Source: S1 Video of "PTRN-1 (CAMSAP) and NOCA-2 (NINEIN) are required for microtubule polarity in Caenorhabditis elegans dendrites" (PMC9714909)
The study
The authors use genetic mutants and live spinning-disk imaging of the PVD neuron in immobilised worms to ask what two microtubule minus-end related proteins, PTRN-1 (CAMSAP) and NOCA-2 (NINEIN homologue), do in dendritic microtubule organization.

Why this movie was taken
It compares microtubule growth in the anterior dendrite of the PVD neuron while that dendrite is still developing (L2-L3 stage animals were picked for such imaging). EBP-2::GFP, shown in grey, binds microtubule plus-ends only while they grow, so each moving spot (comet) reports a growing end and its direction. Four stacked panels, labelled from top to bottom: wild type, ptrn-1 mutant, noca-2 mutant (whole coding sequence deleted), and ptrn-1;noca-2 double mutant. Imaged at 1 frame per second; the printed clock (min:sec) runs from 00:00 to 02:00. No scale bar is printed.

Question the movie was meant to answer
Where along the developing anterior dendrite do microtubules grow, in which direction and how often, and does this differ between the four genotypes?

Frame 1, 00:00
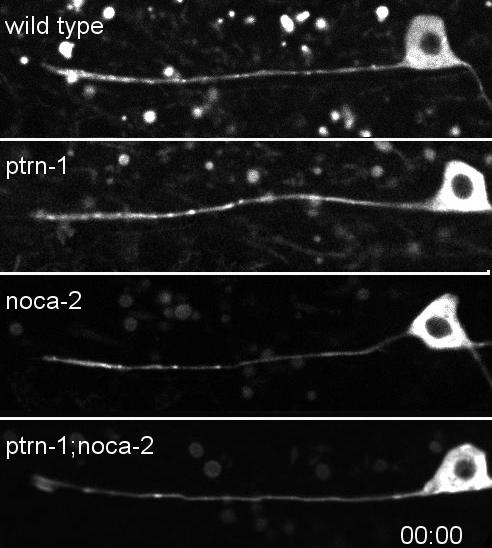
Each panel shows a PVD sensory neuron, with its anterior dendrite growing from the cell body toward the head. Microtubules here act as tracks for motors, so their polarity determines which cargoes reach the growing tip. In earlier work, this dendrite's microtubules were mostly minus-end-out, so plus ends grow toward the soma, and a mobile organizing centre carried on RAB-11 endosomes near the growth cone seeded microtubules. CAMSAP proteins such as PTRN-1 stabilise free minus ends, and ninein-family proteins are linked to organizing centres and dynein. The experiment asks whether losing PTRN-1, NOCA-2 or both changes where, how often and in which direction plus ends grow.

At time zero, all four neurons have a soma and a long unbranched primary dendrite, so neither protein, nor the pair, is strictly required to extend this process. Unbound EBP-2 fills the cytoplasm but is largely excluded from the nucleus. Small puncta along the dendrites are probably growing plus ends. Signal is concentrated in the distal dendrite in wild type and both single mutants, as distal nucleation would predict; the double mutant has fewer distinct spots and a broadened tip. One frame cannot reveal direction or rate, and expression differs between animals, so brightness cannot rank the genotypes.

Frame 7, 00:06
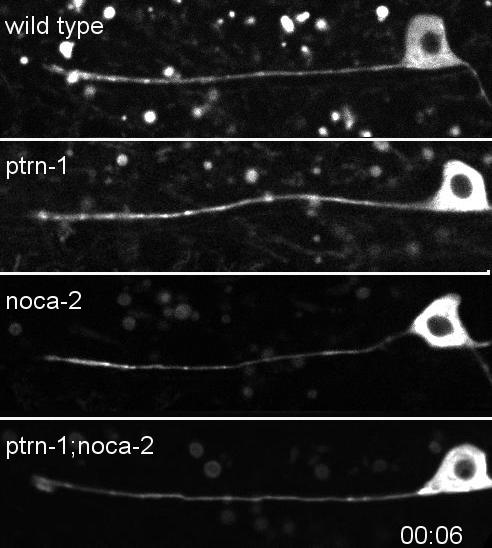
In the ptrn-1;noca-2 dendrite, microtubules are growing with plus ends out, away from the soma. The EBP-2 signal just outside the cell body moves toward the tip, separating into two neighbouring spots that both advance distally, while farther out a bright comet also heads for the tip. Movement over successive seconds argues for growing plus ends rather than static aggregates. By the end, EBP-2 has also accumulated at the dendrite base, perhaps because more plus ends are growing in from the soma. If distal nucleation or minus-end anchoring is weakened, soma-derived microtubules could populate this dendrite instead, but a few comets cannot establish that.

The other three dendrites do the reverse along their shafts. In wild type, ptrn-1 and noca-2, separate comets step toward the soma, which fits minus-end-out growth. In the terminal segment of wild type, EBP-2 instead moves toward the tip. Earlier work found the same split on either side of the organizing centre, with short plus-end-out microtubules reaching into the growth cone (PMC7375809). No dendrite visibly lengthens.

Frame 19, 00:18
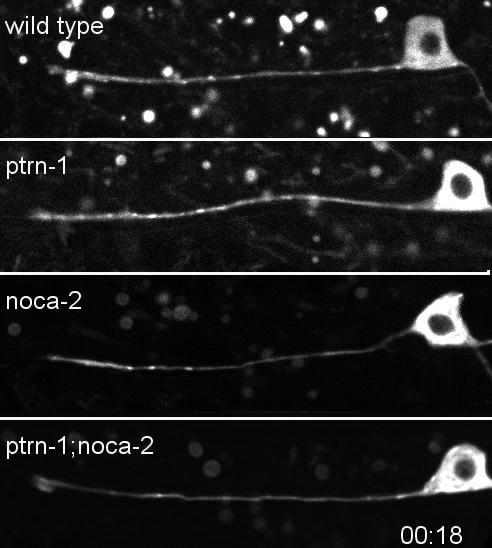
In the ptrn-1;noca-2 neuron, microtubules now enter the dendrite from the soma one after another, plus ends leading. The EBP-2 pool at the dendrite base resolves into comets that leave the cell body and advance distally, and another emerges by about 00:16 and follows. This supports the earlier guess that the basal signal was growing ends. Farther out, one bright comet reaches the region just behind the tip by about 00:17, and another appears abruptly in the distal half at 00:13 and steps tipward. No comet approached that point from the soma side, so this end was probably rescued or started locally.

The wild-type neuron shows both orientations near its soma. One comet leaves the cell body at about 00:09 and grows tipward through the most proximal dendrite, toward another growing somaward; they come close by about 00:17. Elsewhere along the wild-type shaft, growth is somaward. Both single mutants share that shaft polarity: in ptrn-1, a bright comet runs through the proximal dendrite toward the soma from about 00:11, and in noca-2 comets leave the distal stretch. PTRN-1 and NOCA-2 may therefore act redundantly in keeping minus-end-out growth dominant, though this rests on one animal per genotype.

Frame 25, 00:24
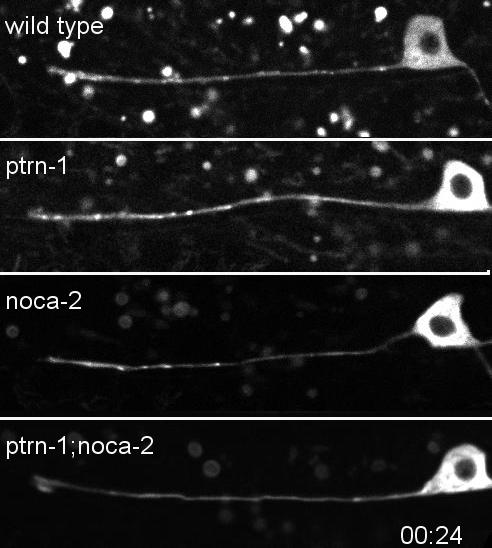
In the single mutants, microtubules keep growing minus-end-out. In noca-2, the leading EBP-2 comet on the soma side of the distal stretch advances clearly toward the cell body and others follow. In ptrn-1, a train of comets shifts the same way, and the proximal comet draws closer to the soma. This firms up the direction inferred earlier and suggests repeated distal initiation or regrowth without either protein alone, although no nucleation event is resolved. Wild-type comets along mid-dendrite move somaward too, but near the cell body a second plus end has entered from the soma at about 00:18 and grows tipward. Some outward growth is therefore normal at the base of this dendrite.

In the ptrn-1;noca-2 neuron, outward traffic dominates: a comet near the base advances steadily tipward, briefly resolving into two close spots before one remains distinct. The bright distal comet has faded, probably because that end paused or began shrinking, though it may have left focus. No comet train emerges from the broadened tip, fitting weakened distal microtubule generation or stabilisation.

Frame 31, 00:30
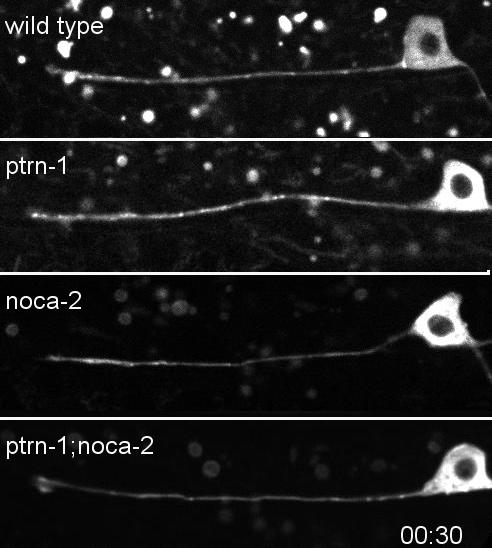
In the ptrn-1 neuron, a microtubule grows minus-end-out all the way to the cell body: the comet in its proximal dendrite closes the remaining gap and merges with the soma signal by about 00:28. Plus ends can therefore cover the proximal dendrite and reach the soma without PTRN-1, though where this microtubule began is not seen. Farther out, ptrn-1 comets become distinct in mid-dendrite during the last seconds and step the same way; some may be rescues of existing microtubules, since their starting points are not resolved. The leading noca-2 comet also continues somaward but dims, perhaps as its growth slows.

In wild type, shaft comets keep moving somaward, but the comet nearest the cell body continues tipward until about 00:29 and then fades, still close to the base. EBP-2 brightens along the adjoining soma margin from about 00:25 and at the dendrite base by about 00:29. No comet was followed along the dendrite into this spot, so it may be a soma-derived end about to enter.

The ptrn-1;noca-2 neuron still sends growing ends outward: the proximal comet advances tipward and fades, while another spot appears behind it, probably a further soma-derived plus end.

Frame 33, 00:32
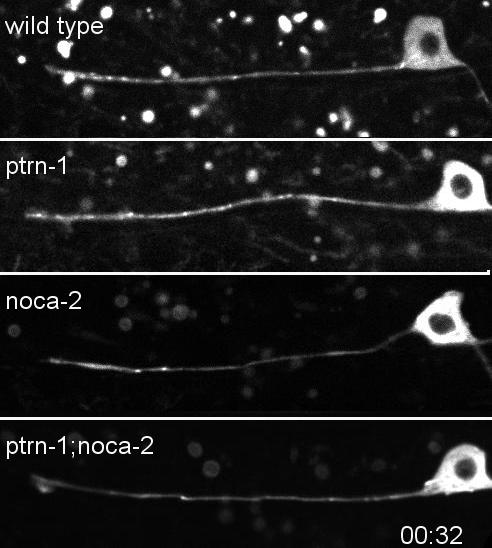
In the ptrn-1;noca-2 neuron, a plus-end-out microtubule is growing vigorously in the distal half of the dendrite. EBP-2 brightens sharply over one second at a formerly dim spot, which then steps toward the tip. The spot lies almost where the comet of 00:13 began, so an existing microtubule may have been rescued there again, although local nucleation would look alike. Either way, outward growth persists far from the soma.

In the single mutants, somaward growth continues along the shaft: the noca-2 comet just leaving the distal stretch brightens and advances well beyond the slight tissue drift, and ptrn-1 spots on the soma side of that stretch also step somaward. At the ptrn-1 tip, EBP-2 extends outward while the soma stays put. Its pace resembles that of the comets, so a short plus-end-out microtubule is probably growing into the tip, though membrane extension could contribute. Such tipward growth is normal in the growth cone (PMC7375809), so it does not by itself signal lost polarity.

In wild type, EBP-2 at the dendrite base draws into a short streak at the neck. Its direction is not yet readable, but recent comets near this base grew outward.

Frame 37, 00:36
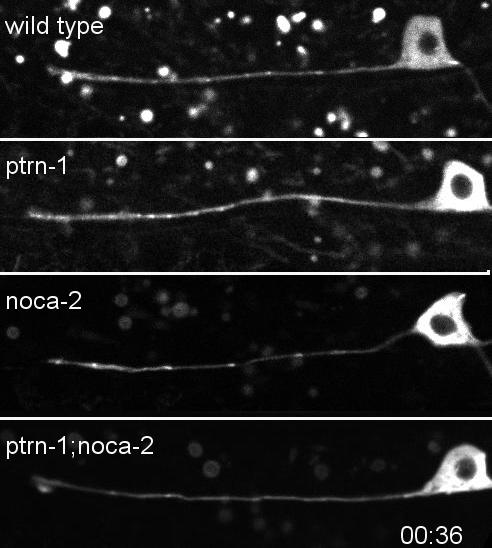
In the ptrn-1;noca-2 neuron, the soma sends another growing plus end into the dendrite. EBP-2 gathered at the junction condenses into a comet that has stepped away from the cell body by 00:36, so this entry route keeps being used. The distal plus-end-out comet advances tipward but fades within a few seconds, probably as growth slows or ends.

The wild-type neuron also admits a plus end here: the streak at the neck draws out and moves tipward from about 00:33. Along the rest of its shaft, comets run the other way, including one advancing quickly somaward through the proximal half. Opposed microtubules therefore coexist close to the wild-type soma.

In the single mutants, growth is more evident in mid-dendrite. Separate EBP-2 spots brighten abruptly in noca-2, too late to give a firm direction; rescue of existing microtubules or return to focus could explain them. The comet near its distal stretch still creeps somaward. In ptrn-1, spots proximal to the EBP-2-rich stretch resolve into a train. Its tip signal draws back while the soma stays put, so the earlier outward extension was transient, favouring a short-lived microtubule over lasting tip growth.

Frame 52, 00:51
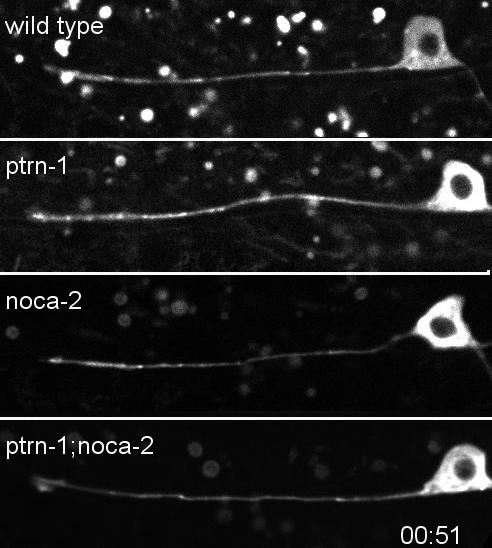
In the wild-type neuron, a microtubule completes minus-end-out growth to the cell body. Its EBP-2 comet runs somaward through the proximal dendrite, enters the soma at about 00:46 and continues briefly along the soma margin, passing a slower plus end that is still growing outward from the base. By 00:51 another spot lies inside the soma near the base; its path was not followed.

In ptrn-1, a comet steps steadily somaward from about 00:38, reaches a small side swelling that barely moves, and by 00:51 is fading there. Growth has probably slowed or ended, although fluorescence from the swelling hides the exact stopping point. In noca-2, mid-dendrite spots shift somaward, but a spot just outside the cell body moves tipward from about 00:47, so this soma too probably releases an occasional plus end.

The ptrn-1;noca-2 neuron keeps growing plus ends outward along the dendrite. A proximal comet is farther from the soma by 00:51, while a distal spot brightens around 00:48 and then steps tipward. This is the third start within one short stretch, after 00:13 and 00:31, which suggests a favoured place for rescue or nucleation.

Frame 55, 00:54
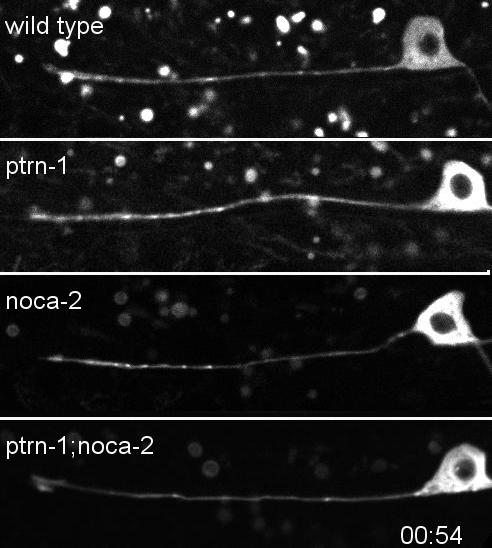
In the wild-type neuron, microtubules grow in both directions, each in its own territory. Two EBP-2 comets in the proximal half step toward the soma, continuing the minus-end-out growth of the shaft, while from about 00:51 a comet leaves the cell body and grows tipward into the most proximal dendrite. The spot inside the soma fades, probably as that end stopped growing. Both single mutants keep somaward growth along the shaft: the ptrn-1 comet train shifts that way, and noca-2 resolves a string of spots on the soma side of its distal stretch. Close to the noca-2 soma, however, a second outward comet appears at about 00:53.

In the ptrn-1;noca-2 neuron, outward growth is not limited to the base: its proximal and distal comets both advance tipward, and EBP-2 condenses again at the dendrite base, probably another plus end about to enter. If magnifications match, its proximal comet moves at least as fast as the wild-type ones. Losing both proteins therefore seems to alter microtubule origin or orientation rather than slow plus-end growth.

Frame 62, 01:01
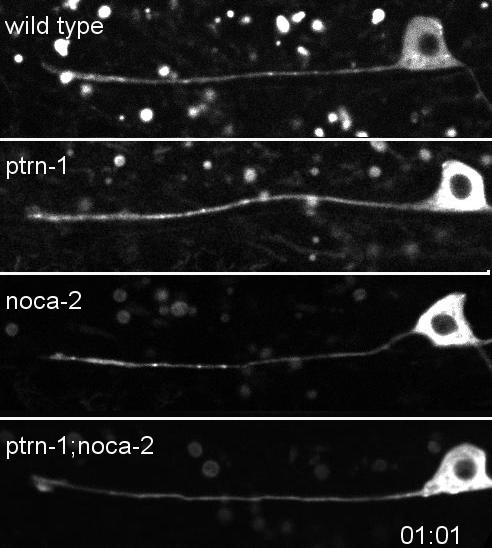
In the ptrn-1;noca-2 neuron, the soma feeds several plus-end-out microtubules into the dendrite in quick succession. EBP-2 gathered at the junction at 00:54 resolves into a comet that leaves the cell body by about 00:58, supporting the entry predicted earlier. Two others already lie ahead of it, and all three step tipward at similar speeds. By 01:01 they have dimmed within the proximal part of the dendrite, and the middle stretch beyond them shows no comets although it stays sharp. Growth from the soma thus probably ends before mid-dendrite.

In wild type, the comet that left the soma at 00:51 grows tipward until about 01:01 and is lost after roughly a seventh of the dendrite, while shaft comets continue somaward. Outward entry itself is therefore not abnormal; the double mutant differs in its extent and in lacking the opposing traffic. EBP-2 spots along the wild-type soma edge away from the dendrite probably mark growth within the cell body.

In noca-2, a row of comets beyond the distal stretch shifts somaward, more slowly than the double mutant's, while the outward signals near its soma persist. In ptrn-1, mid-dendrite comets also move somaward.

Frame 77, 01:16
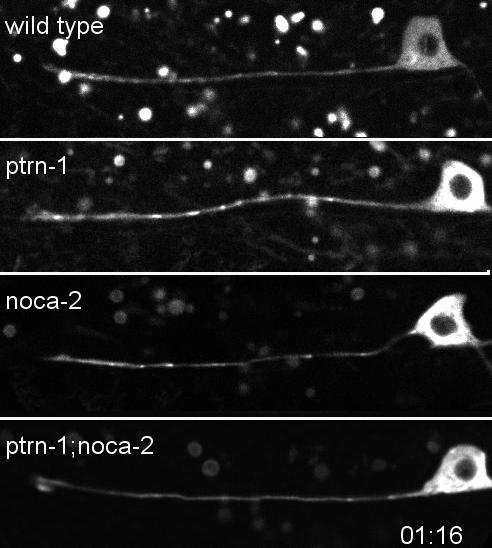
In the ptrn-1 neuron, growing microtubule ends form a dense somaward train. EBP-2 comets leave the distal stretch one behind another, each stepping toward the cell body, and by 01:16 fresh bright spots follow them, including one near the tip. Another spot now lies just soma-side of the side swelling, so some growth probably passes that point. Repeated distal nucleation or rescue would refill the train; PTRN-1 alone is not needed. In noca-2, shaft comets also advance somaward, including one appearing in the proximal half at about 01:12. Nearest its soma, however, one comet creeps tipward throughout the interval, so oppositely growing ends share the proximal dendrite.

The ptrn-1;noca-2 dendrite grows outward in two separate zones. A proximal comet advances tipward from about 01:02 to 01:14 but stops short of mid-dendrite, with others following behind it. In the distal half, a comet starts abruptly at 01:05, near the site of the earlier starts, and runs tipward until about 01:16.

Wild-type comets dim as fluorescence bleaches, but those that can be followed in the shaft still step somaward. A spot inside the soma near the dendrite base has no traced dendritic source and may be somatic growth.

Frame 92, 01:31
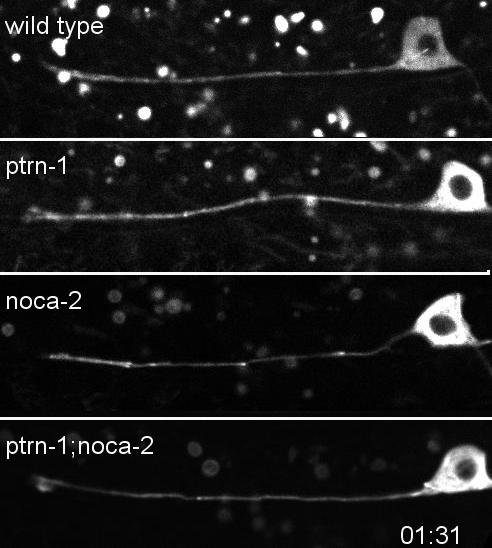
In the ptrn-1 neuron, microtubules grow minus-end-out past the side swelling, confirming the passage I suspected. One EBP-2 comet steps steadily somaward from just beyond the swelling and slows and fades by about 01:31, still short of the cell body, while a fainter one ahead of it continues to the edge of the soma. The distal comets behind them keep coming, so the supply of growing ends is sustained. In noca-2, one comet advances somaward through mid-dendrite, and another in the proximal half brightens from about 01:26 and steps the same way.

The ptrn-1;noca-2 soma is refilling its outward supply: EBP-2 concentrates at the dendrite base from about 01:24 and by 01:31 extends into the process, probably as new plus ends enter. In the distal half, two short tipward runs begin at about 01:22 and 01:29, again close to the earlier starts.

In wild type, an EBP-2 streak appears in the soma on the dendrite side by about 01:27 and lies beside or over the nucleus by 01:31, roughly in line with the dendrite. It may be a dendritic microtubule continuing inward, but no dendritic comet was followed into it, and a soma-born one would look similar.

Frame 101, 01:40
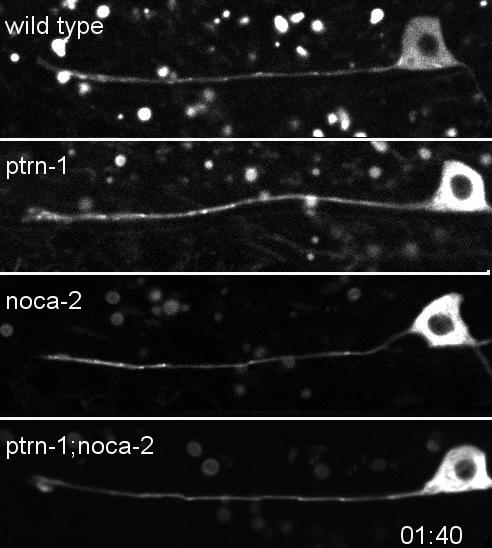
In the ptrn-1;noca-2 neuron, the EBP-2 pool at the dendrite base now supplies a procession of plus-end-out microtubules. A comet leaves the junction around 01:32, and by 01:36 two comets ahead of it occupy the proximal half and step tipward at similar speeds, keeping their spacing. Neither crosses into mid-dendrite. In the distal half, a comet starts separately at about 01:35 and steps tipward, so the soma is one of two visible sources of outward growth here.

The other dendrites keep the opposite shaft polarity. In noca-2, the proximal comet steps somaward until about 01:34, then fades well short of the cell body, probably as growth slows or ends, while a close pair just beyond the distal stretch follows the same way. In ptrn-1, spots still line the distal half by 01:40, consistent with continuing initiation or rescue. Wild-type comets in the shaft also advance somaward.

In wild type, the somatic EBP-2 streak appears to continue past the nucleus to the far side of the soma by 01:34, then disappears. Its inward direction fits a dendritic microtubule growing deep into the cell body, but its origin remains unseen.

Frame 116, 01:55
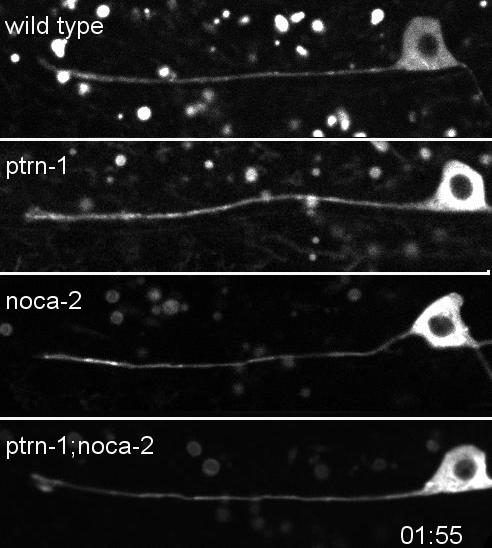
In the noca-2 neuron, two oppositely growing microtubules meet near the cell body. One EBP-2 comet steps somaward through the proximal dendrite from 01:40, starts round the bend by about 01:48 and dims there by about 01:53, short of the soma. A second comet has meanwhile emerged from the cell body at about 01:47 and grows tipward toward the same bend. The somaward end may be the one that faded around 01:34, which would make that fade a pause or brief loss of focus. NOCA-2 alone is therefore not needed for somaward growth along most of the proximal dendrite, and growth also continues in the distal stretch.

The ptrn-1;noca-2 neuron has only outward comets over the same proximal region: one advances tipward from about 01:45 to 01:52, and another follows closer to the soma by 01:50. Both are faint by 01:55, probably because growth slows or ends. At about 01:52 a further distal comet starts near the familiar site and heads tipward.

In ptrn-1, a comet past the side swelling steps somaward from about 01:42 to 01:51, and spots still occupy the distal half. Wild-type comets, though dim, also step somaward through the proximal half.

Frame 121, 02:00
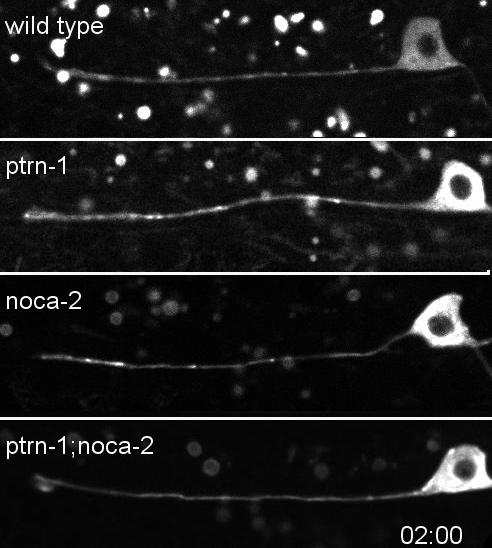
In the ptrn-1;noca-2 neuron, the soma is again preparing outward traffic. EBP-2 condenses into bright spots at the dendrite base by about 01:56, then draws out into the neck by 02:00, probably as plus ends enter. In the distal half, the comet that started at about 01:52 keeps stepping tipward, so outward growth still operates in both zones of this dendrite.

Both single mutants end with the opposite shaft polarity. In ptrn-1, a microtubule emerges past the side swelling by about 01:58 and keeps growing somaward, while bright spots farther out continue the train. In noca-2, a mid-dendrite comet steps steadily somaward, and another spot brightens nearer the soma at 02:00, although EBP-2 just outside its cell body still moves outward. Faint wild-type comets shift somaward in mid-dendrite.

Across these two minutes, wild type and either single mutant keep minus-end-out growth along the shaft, with a few plus ends entering from the soma and stopping near the base. The double mutant shows almost only plus-end-out growth. This fits redundant roles in generating or stabilising minus-end-out microtubules, though one neuron per genotype cannot establish frequency.

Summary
Microtubules give a dendrite its polarity: motors read plus and minus ends as directions, so orientation determines which cargo reaches the tip. In earlier work, a RAB-11 endosome-based organizing centre near the PVD growth cone seeded microtubules growing back toward the soma and short ones growing into the tip (PMC7375809). Here, wild type, ptrn-1 and noca-2 all grow plus ends somaward along the shaft. A ptrn-1 comet reaches the soma by about 00:28 and a wild-type one at about 00:46, and comets leave the EBP-2-rich distal stretch repeatedly. A few plus ends also enter from the soma in wild type (00:09, 00:18, 00:33, 00:51) and noca-2 (00:47, 00:53, 01:47), but they stop near the base. The ptrn-1;noca-2 neuron has almost only tipward growth. Its soma feeds in plus ends throughout, and separate tipward comets start in the distal half. Either protein therefore probably suffices to sustain distal generation or stabilisation of minus-end-out microtubules. A related redundancy is known in the worm epidermis, where PTRN-1 acts in parallel with another ninein homologue, NOCA-1 (PMC4608005). No dendrite clearly lengthened.

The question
The movie answers direction and place well for these four neurons. Along the shaft, growth is overwhelmingly somaward in wild type and both single mutants; in the terminal segment of wild type and ptrn-1 some of it runs tipward. Near the soma, wild type and noca-2 mix both directions, with outward comets lost within about a seventh of the dendrite. In the double mutant, outward comets fill roughly the proximal third and part of the distal half, leaving the middle without visible growth. Frequency is only roughly answered: about six to ten somaward comets pass a mid-shaft point in two minutes in wild type, seven to eleven in ptrn-1 and fewer in noca-2, whereas seven to eleven tipward comets pass proximal points in the double mutant. There is one neuron per genotype, crowded distal ends cannot be counted, and wild type bleaches. Nucleation is never resolved.

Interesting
1. The double mutant's distal comets start abruptly within one short stretch (00:13, 00:31, 00:48, 01:05, 01:22, 01:29, 01:35, 01:52), although no comets cross the sharply focused middle of the dendrite. A stable microtubule may be rescued there repeatedly, or a displaced nucleation site may lie there. The clustering is clear, the cause unknown. Labelled tubulin together with γ-tubulin would distinguish these.

2. Plus ends enter the dendrite from the soma in wild type and noca-2 too, but go extinct near the base. The dense minus-end-out array may block or destabilise them, and losing it could let them run farther. The short range is clear, the cause a guess. Cutting the shaft array locally, then following soma-derived comets, would test it.

3. No comet train leaves the double mutant's broadened tip. In a companion movie from the same study, RAB-11 lies well out in the growing dendrite in wild type and both single mutants, but mainly in the soma and dendrite base in the double mutant. The organizing centre may therefore fail to leave the cell body, though those are different animals. Imaging RAB-11 and EBP-2 together, then restoring either protein in PVD, would test this.

